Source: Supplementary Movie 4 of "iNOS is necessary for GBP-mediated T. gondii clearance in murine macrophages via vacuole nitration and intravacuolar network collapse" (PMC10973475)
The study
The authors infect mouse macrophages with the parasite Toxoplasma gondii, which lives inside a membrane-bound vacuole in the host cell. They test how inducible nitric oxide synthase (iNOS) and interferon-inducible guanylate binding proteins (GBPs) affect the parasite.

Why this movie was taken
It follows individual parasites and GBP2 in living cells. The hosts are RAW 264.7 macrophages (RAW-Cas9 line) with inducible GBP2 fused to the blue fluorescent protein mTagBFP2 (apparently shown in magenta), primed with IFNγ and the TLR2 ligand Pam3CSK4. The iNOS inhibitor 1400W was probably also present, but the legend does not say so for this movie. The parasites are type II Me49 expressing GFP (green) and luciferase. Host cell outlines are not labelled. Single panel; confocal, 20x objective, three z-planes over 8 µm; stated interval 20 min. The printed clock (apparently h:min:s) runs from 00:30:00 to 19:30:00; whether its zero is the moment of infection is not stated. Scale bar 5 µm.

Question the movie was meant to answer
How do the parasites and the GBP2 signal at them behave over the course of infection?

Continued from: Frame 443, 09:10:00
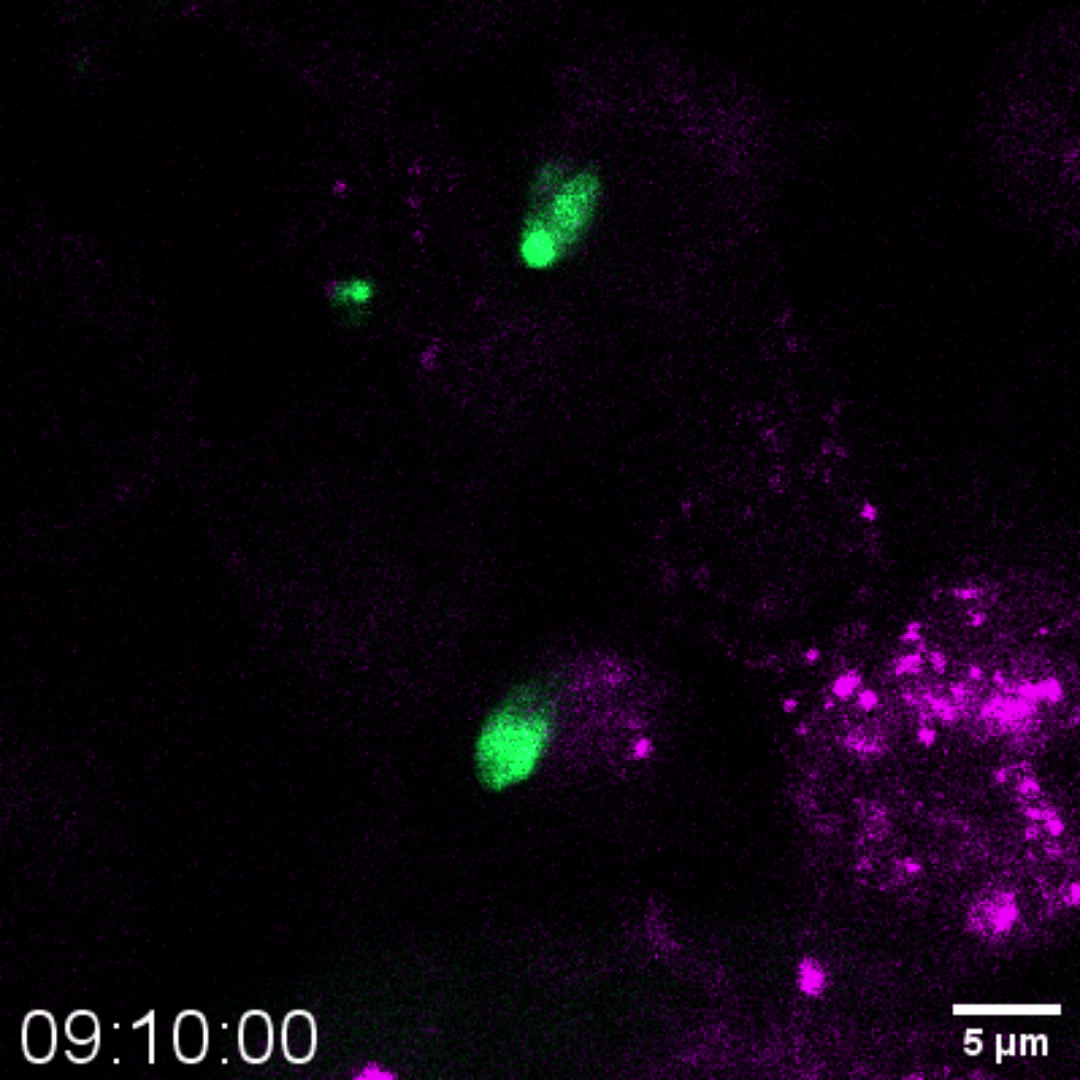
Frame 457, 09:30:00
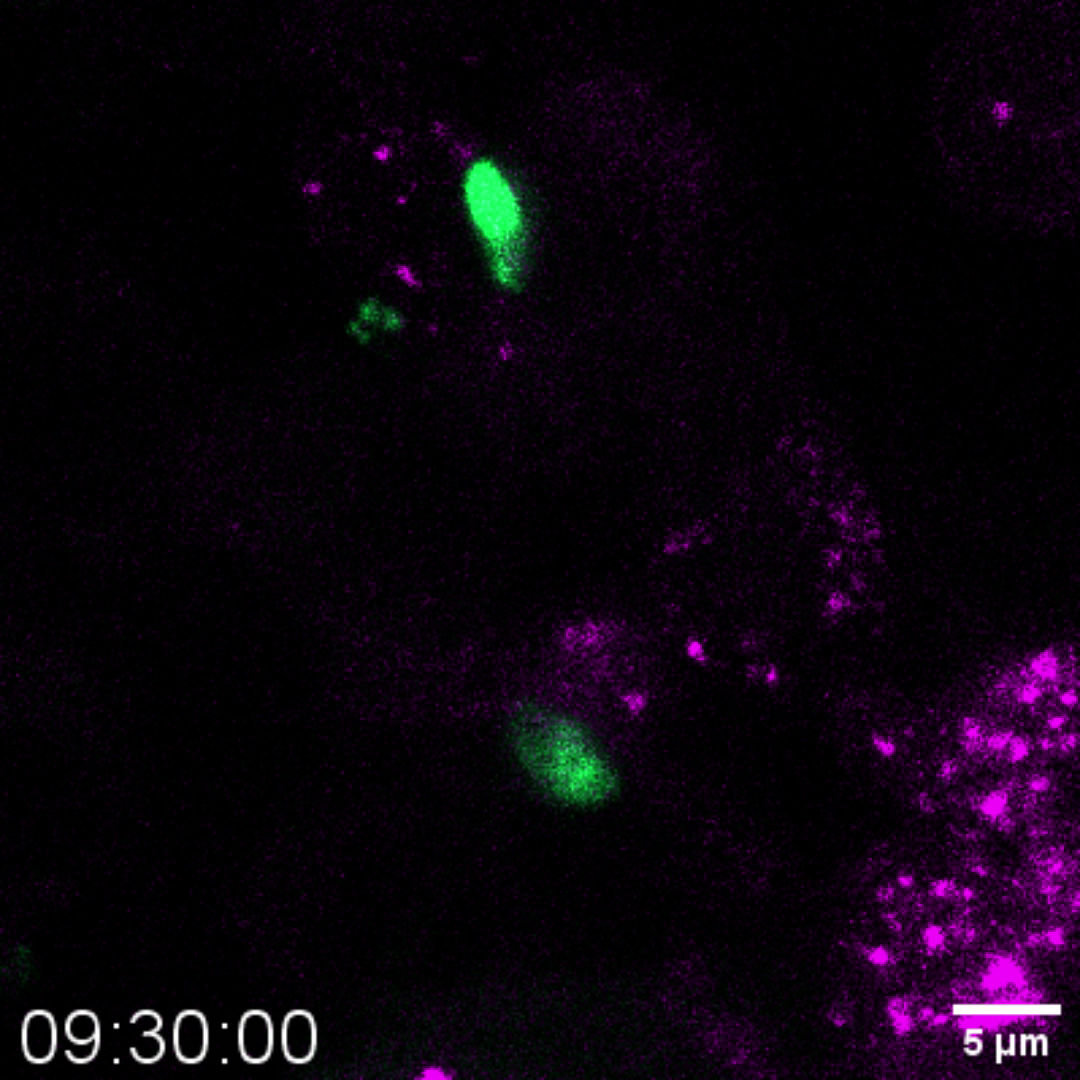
The parasite labelled "Divide" is still a single intact body in its host, so division remains unconfirmed. The dim extension at 09:10 has resolved into one oval about 5 µm long, making a defocused second daughter less likely than a tilted end. Its GFP is dimmer but still fills that oval, which fits a focus change better than leakage. Host GBP2 remains a diffuse patch beside it, with a punctum about 4 µm from its centre and no renewed coat.

The uncoated upper parasite has lost its round, bright end and now shows a bright, smooth body with a dim tail. This fits one tilted cell, although two parasites overlapping at different depths remain possible. The nearby GFP remnant has opened from a compact spot into a dim cluster of grains, which supports degraded parasite material, probably in a host digestive compartment; host GBP2 puncta lie near it without enclosing it. The puncta-rich neighbouring macrophage has shifted several micrometres away, again with no visible parasite.

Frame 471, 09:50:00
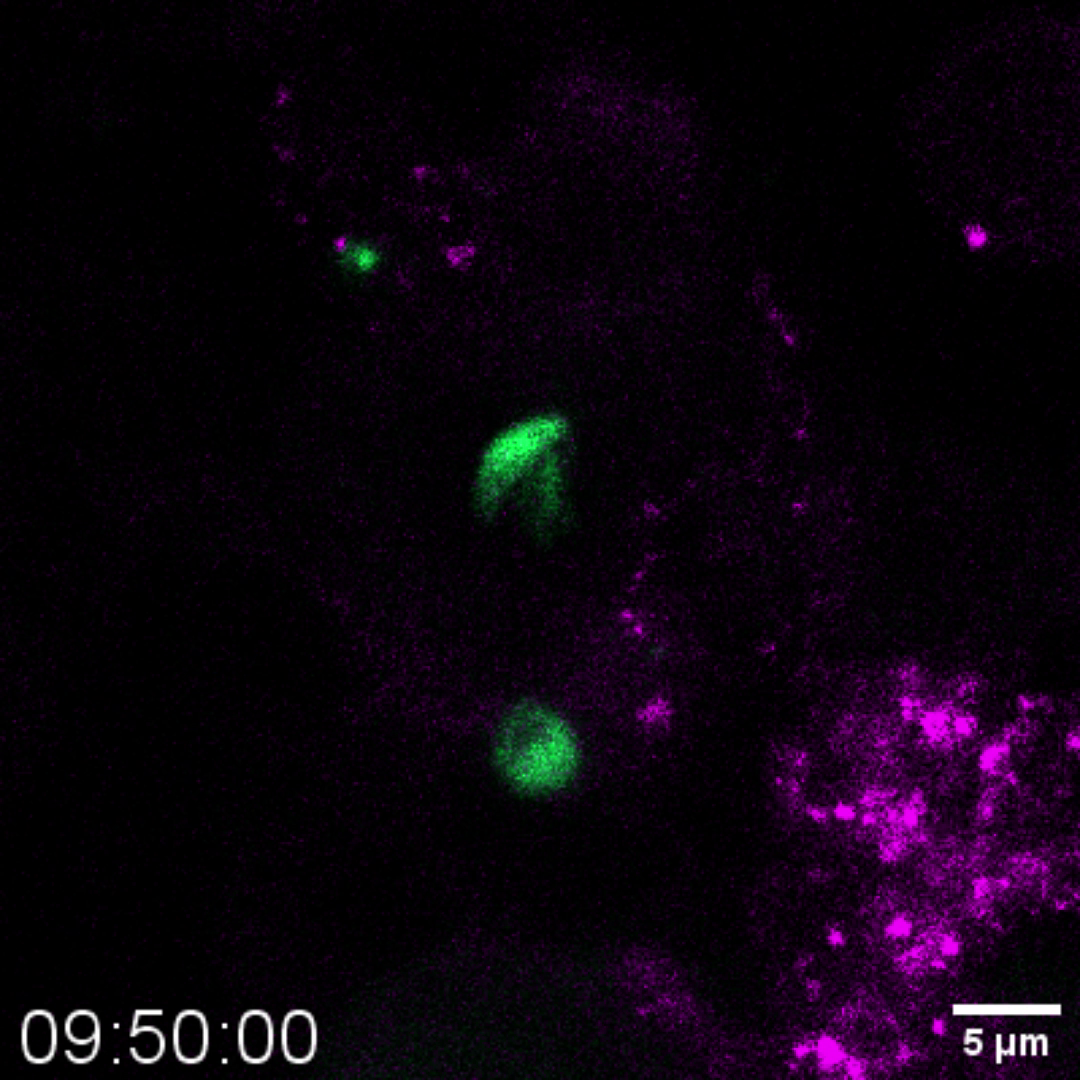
An uncoated parasite may now be showing the outcome of division. Where the upper parasite was a smooth body with a dim tail, the likeliest match now lies about 12 µm closer to the lower parasite and forms a V: a bright crescent about 6 µm long and a dimmer arm, meeting at one end. In other work, new daughter tachyzoites often stay joined at their posterior poles, so this probably shows two cells at different depths, weakening my reading at 09:30 of one tilted cell. A single parasite with a GFP-excluding region, or two touching neighbours, could look similar. No GBP2 is enriched on it.

The parasite labelled "Divide" is now round, about 4 µm across, with a slightly dim interior spot. Its GFP is retained, so an end-on view is likelier than damage. The nearest bright GBP2 punctum is about 6 µm from its centre, with no renewed coat.

The GFP remnant has compacted again and touches a GBP2 punctum at its edge. It moved away from the upper parasite, so the two probably occupy separate compartments.

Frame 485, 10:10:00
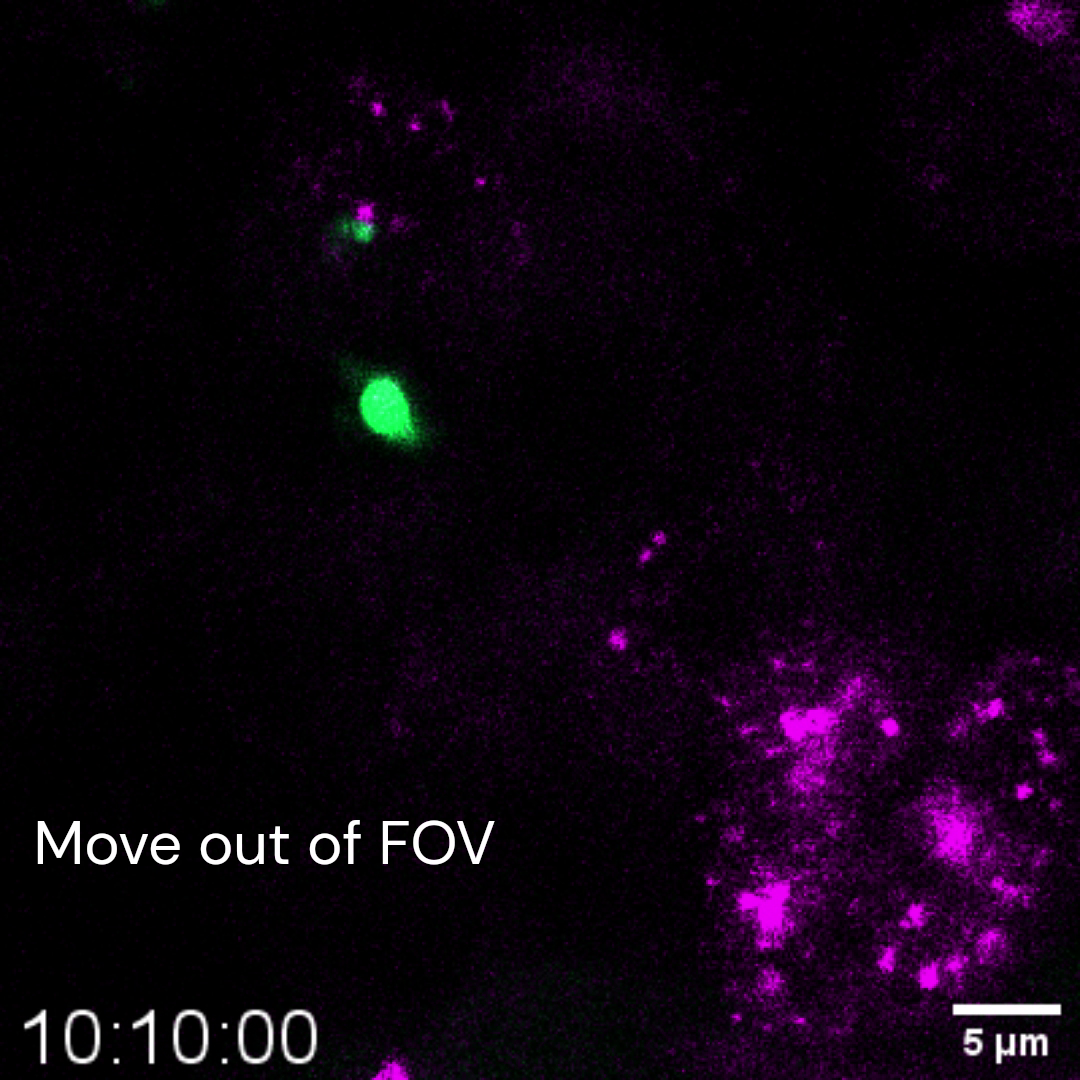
The parasite that shed its GBP2 has left the imaged volume, apparently alive when last seen. It was about 15 µm from the nearest edge at 09:50, and the authors label its absence "Move out of FOV". Its host may have stayed: the nearest bright GBP2 punctum has shifted only about 4 µm and still lies by faint diffuse GBP2. That makes transport by the macrophage less likely than movement in depth or exit from the host. Rapid lysis cannot be excluded, though no GFP debris or fresh GBP2 coat marks the spot. Its division was never confirmed.

The remaining uncoated parasite, most likely the former V about 7 µm away, is now a bright, compact oval with a dim tip. Two daughters are not resolved, which weakens my reading of division; a swap with the missing parasite is also possible. The GFP remnant has dimmed beside a now brighter GBP2 punctum, consistent with continued degradation. The puncta-rich macrophage has rearranged its GBP2 clumps, still without a visible parasite.

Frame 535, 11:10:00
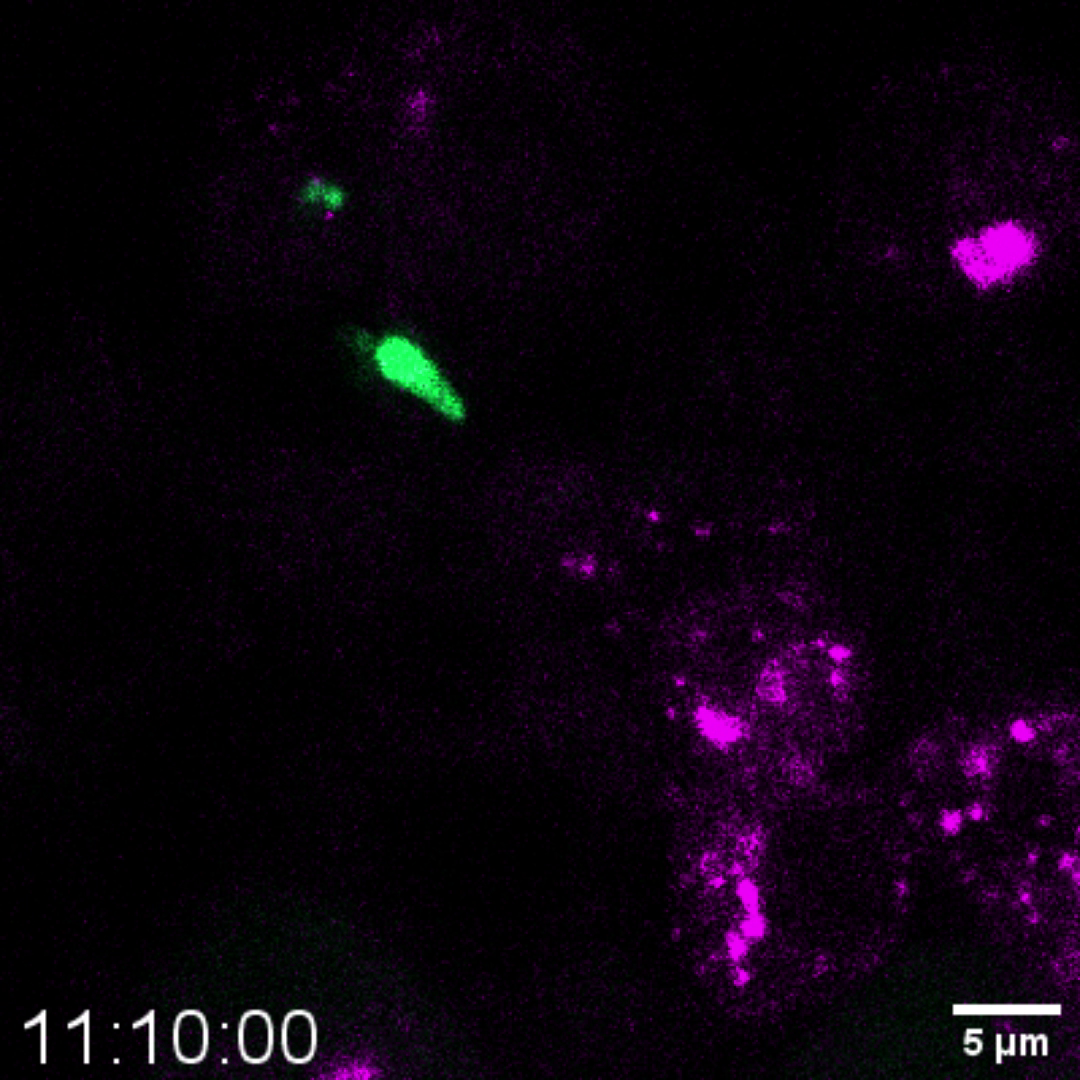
The uncoated parasite persists as a single elongated cell, with no sign of host attack. It has a bright end and dim tail at 10:30, fills evenly to a slim body about 6 µm long at 10:50, and is a tapered wedge at 11:10, as expected for a tachyzoite tilting through the focal depth. This further weakens my 09:50 division reading, though the dim tip beyond its blunt end leaves a hidden second cell possible. The missing parasite has not returned, but a dim GBP2 patch with one punctum remains near where it was, as if its host had stayed behind.

The GFP remnant overlaps a GBP2 punctum at 10:30, then reappears as separate grains, with only specks of GBP2 beside it.

A neighbouring macrophage carries in a dense GBP2 body, about 4 by 3 µm and GFP-negative. It could be a coated vacuole whose parasite lost its GFP, or a protein aggregate; no killing was seen. The puncta-rich area now resolves into at least three cells, so calling it one macrophage was too simple. Host division could contribute, but moving neighbours explain it equally well.

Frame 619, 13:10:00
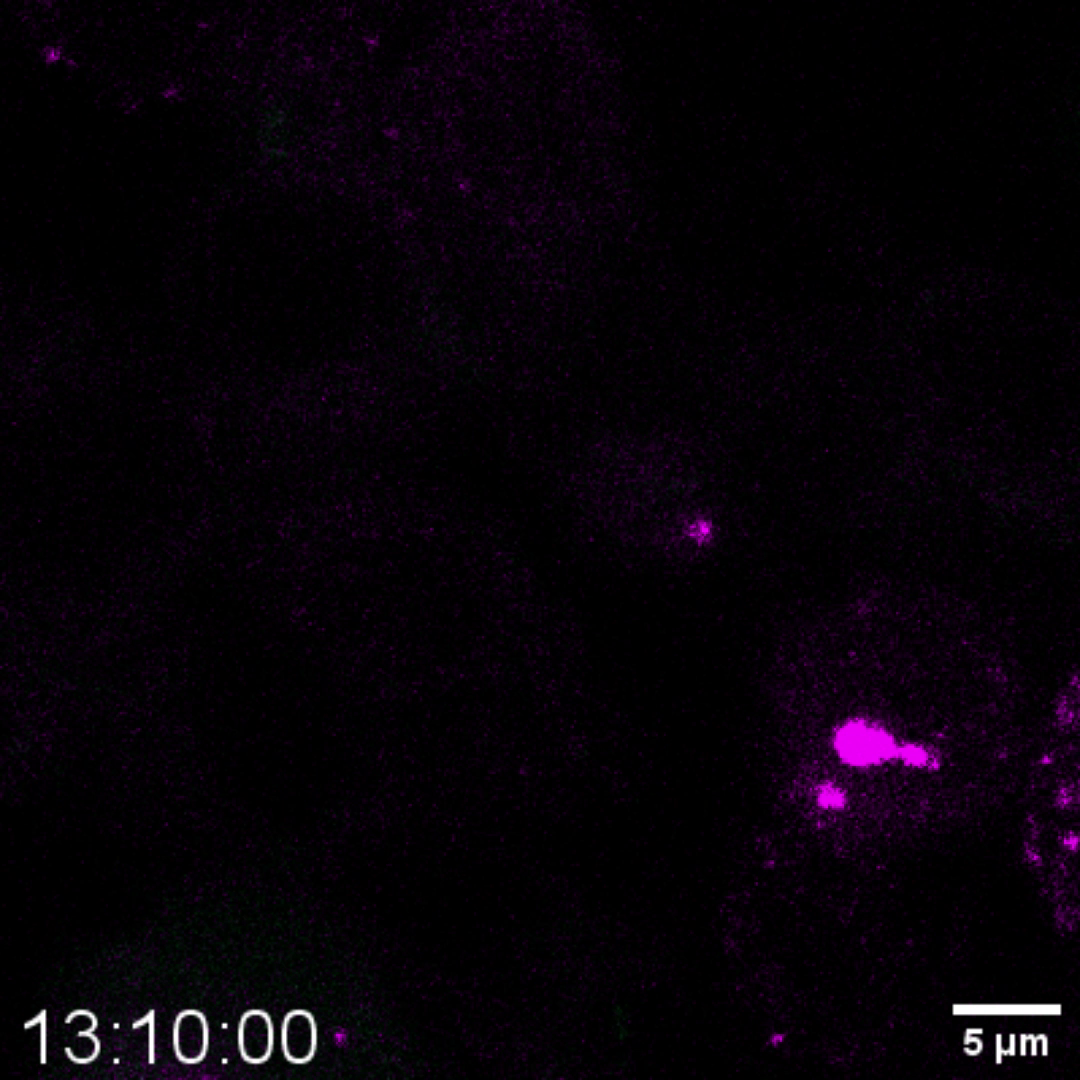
The last well-defined parasite has disappeared, without the macrophage visibly targeting it. It kept bright GFP and its tilted, bright-ended shape, with no GBP2 coat, through 12:30, then was gone by 12:50. The GFP remnant stayed in focus at that step, so a general focus shift is unlikely. Exit from its host, or movement out of the imaged depth or field, is probable; lysis within 20 minutes is possible, but no GFP debris marks the spot. A second daughter was never resolved.

The remnant lay among host GBP2 puncta and only faint GFP is left at 13:10, fitting final degradation or drift out of focus. A dim, round, GFP-positive body at 12:30 and 12:50 is also gone.

The dense GBP2 body split into clumps by 12:10, moved about 14 µm with its motile macrophage by 12:30, and is partly regrouped at 13:10. Such remodelling argues against the single intact coated vacuole I suggested; clustered GBP2 aggregates or membrane fragments seem likelier. The puncta-rich neighbours have largely moved out of view.

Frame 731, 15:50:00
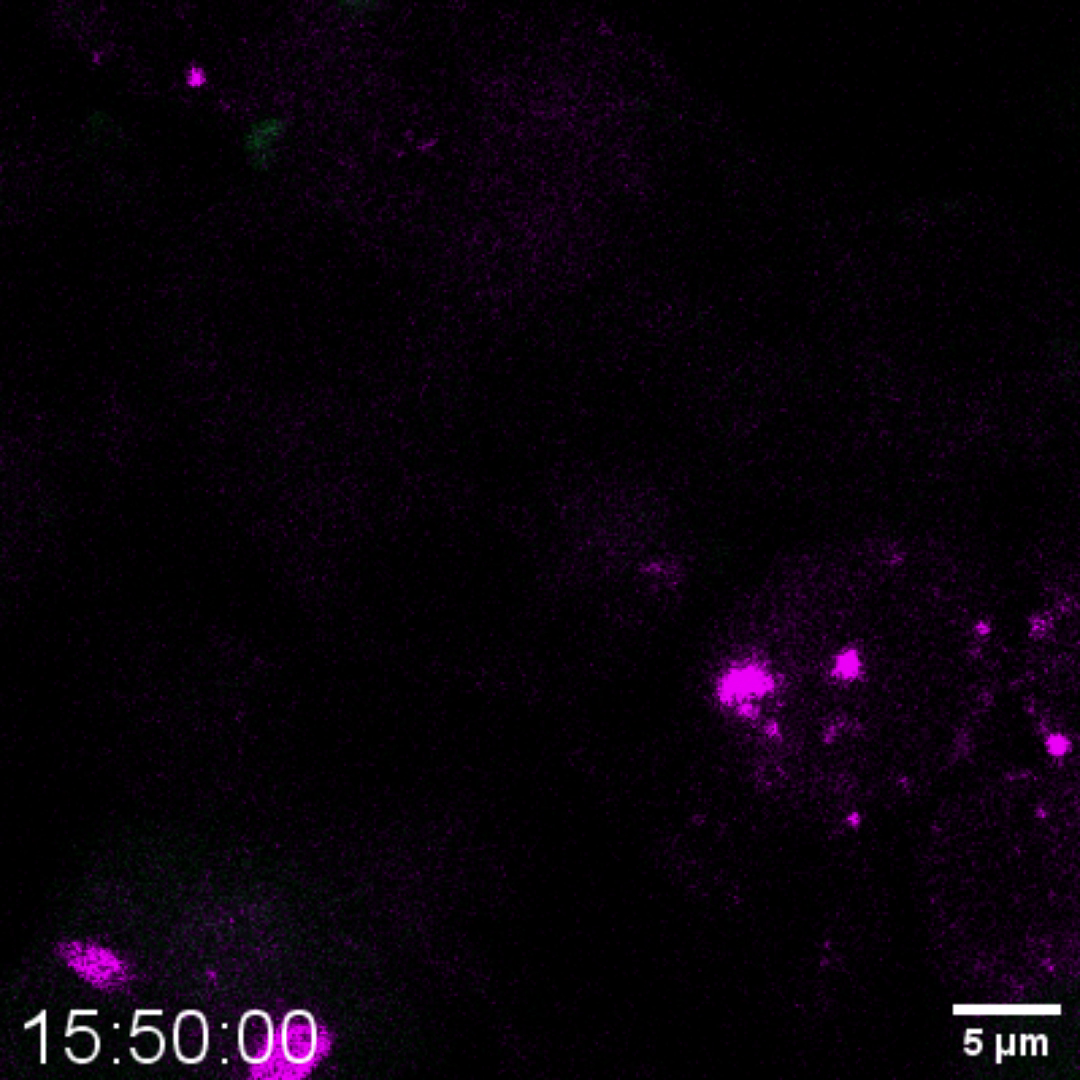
Macrophage GBP2 may now fill parasites that have already lost their GFP, although no killing is seen. In a cell at lower left, a GBP2-rich body emerges from a diffuse patch at 13:30 and is a sharp spindle about 5 µm long at 13:50. From 14:10 to 15:30 the body there is round to oval, about 3 to 4.5 µm long, and at 15:50 a spindle and a rounder body lie about 10 µm apart. Another body already touched the field edge at 13:50, so the changing shape may be tilting or an exchange between at least two bodies. All lack obvious GFP and look filled rather than ringed. In a companion movie of this study, a coated parasite lost its GFP within 20 minutes and became just such a filled body, about 4 by 3 µm, for hours. That makes dead, GBP2-filled parasites plausible here, but aggregates remain possible. The faint GFP haze in this area dates from about 06:30, so it is better explained by autofluorescence than by leakage from these bodies.

The clump-bearing macrophage repeatedly merges and separates its GBP2 bodies, further supporting mobile aggregates or membrane fragments there.

A faint GFP remnant returns near its former place by 15:10, so its disappearance was probably focus drift, not final degradation. No intact-looking GFP-filled parasite returns.

